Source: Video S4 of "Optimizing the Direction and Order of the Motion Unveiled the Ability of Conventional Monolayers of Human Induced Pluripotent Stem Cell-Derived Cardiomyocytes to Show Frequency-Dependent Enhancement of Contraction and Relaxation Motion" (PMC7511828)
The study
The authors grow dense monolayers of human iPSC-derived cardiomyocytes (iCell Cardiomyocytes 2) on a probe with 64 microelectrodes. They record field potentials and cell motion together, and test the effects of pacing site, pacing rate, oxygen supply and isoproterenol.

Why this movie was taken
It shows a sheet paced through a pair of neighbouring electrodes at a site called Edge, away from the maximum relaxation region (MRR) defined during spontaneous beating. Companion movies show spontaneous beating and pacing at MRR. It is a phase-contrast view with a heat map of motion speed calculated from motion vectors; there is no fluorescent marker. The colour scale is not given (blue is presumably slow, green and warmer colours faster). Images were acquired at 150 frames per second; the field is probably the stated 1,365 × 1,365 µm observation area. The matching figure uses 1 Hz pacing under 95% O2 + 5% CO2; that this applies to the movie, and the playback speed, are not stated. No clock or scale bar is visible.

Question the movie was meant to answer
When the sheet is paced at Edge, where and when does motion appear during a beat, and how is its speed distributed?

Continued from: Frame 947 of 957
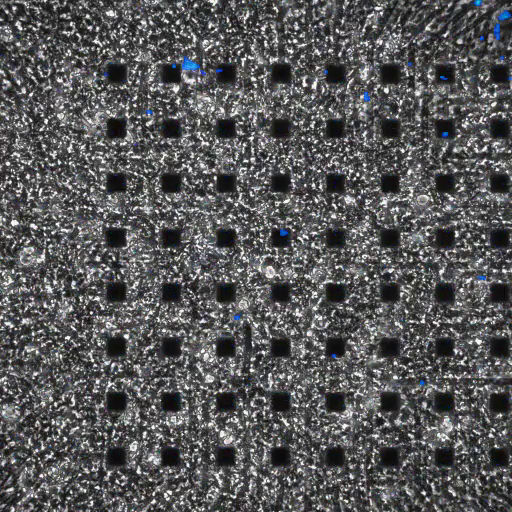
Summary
A paced action potential normally spreads through gap junctions, and calcium entry and release let myosin shorten each cell. Calcium removal then frees cross-bridges, and stretched attachments pull the sheet back. Because the cells are mechanically joined, the map shows unsigned tissue speed, not calcium, voltage or force. Directions below come from the companion movie of Edge pacing without the map (Video S6), matched by pattern and order.

The sheet was nearly still until frame 145, then moved almost everywhere by 159. It shortened fast at first, then more slowly with a far-half patch at 192-239, and approached peak shortening near 255-273. Relaxation followed, fastest at about 321-342 in two bands beside a slow strip. Cells then passed their resting positions, turned near 369, and moved back at 383-447. Tissue between electrodes was nearly still by 465 and stayed so to about 821, after which the image was held. Weak flicker during rest is probably vibration or tracking error.

This is probably one beat, spanning about 19 map refreshes. With at least two images per refresh, as the companion suggests, it lasted about 0.25 s or more at 150 images per second; the true time base is not given.

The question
The movie answers this largely. Onset falls between frames 145 and 159 and involves nearly the whole sheet, with a fast interior band and a lagging side. Late shortening gathers in the far half (192-239). Relaxation is fastest in two bands beside a slow strip (about 321-342). A second speed peak at 383-415 is the return from overshoot, and motion lingers in the far half (431-447). Frames 465-821 show rest.

The fastest-relaxing band largely coincides with the fastest-relaxing tissue in the spontaneous movie (Video S2), so it is probably the MRR, and pacing at Edge did not move it. Pacing at MRR (Video S3) centres relaxation in the same area but with a more different map. No front is resolved and Edge is not marked, so the fastest tissue cannot be equated with the paced site. Unknown colour scales prevent comparing absolute speeds between movies.

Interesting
1. Cells in a strip between two fast bands stay slow during relaxation (287-342) and during the return (383-399). In the companion, tissue moves away from the strip and then toward it, so it behaves as a mechanical node. Whether anchorage or balanced pulls fix it is unknown. Traction force maps and pacing from several more sites would test this.

2. Relaxation overshoots. In the companion, nearly all tissue ends up displaced opposite to its contraction, by a comparable distance, before returning, in each of three beats examined. The pattern is clear; its cause is a guess. Cells outside the field that relax later may stretch it open. A wider field with calcium imaging, or a cut isolating the region, would test this.

3. Cells in the far half lag: they shorten late (192-239) and settle last (431-447). They may activate later, clear calcium more slowly or carry more load. Simultaneous calcium and voltage imaging, with local SERCA inhibition, could separate these.

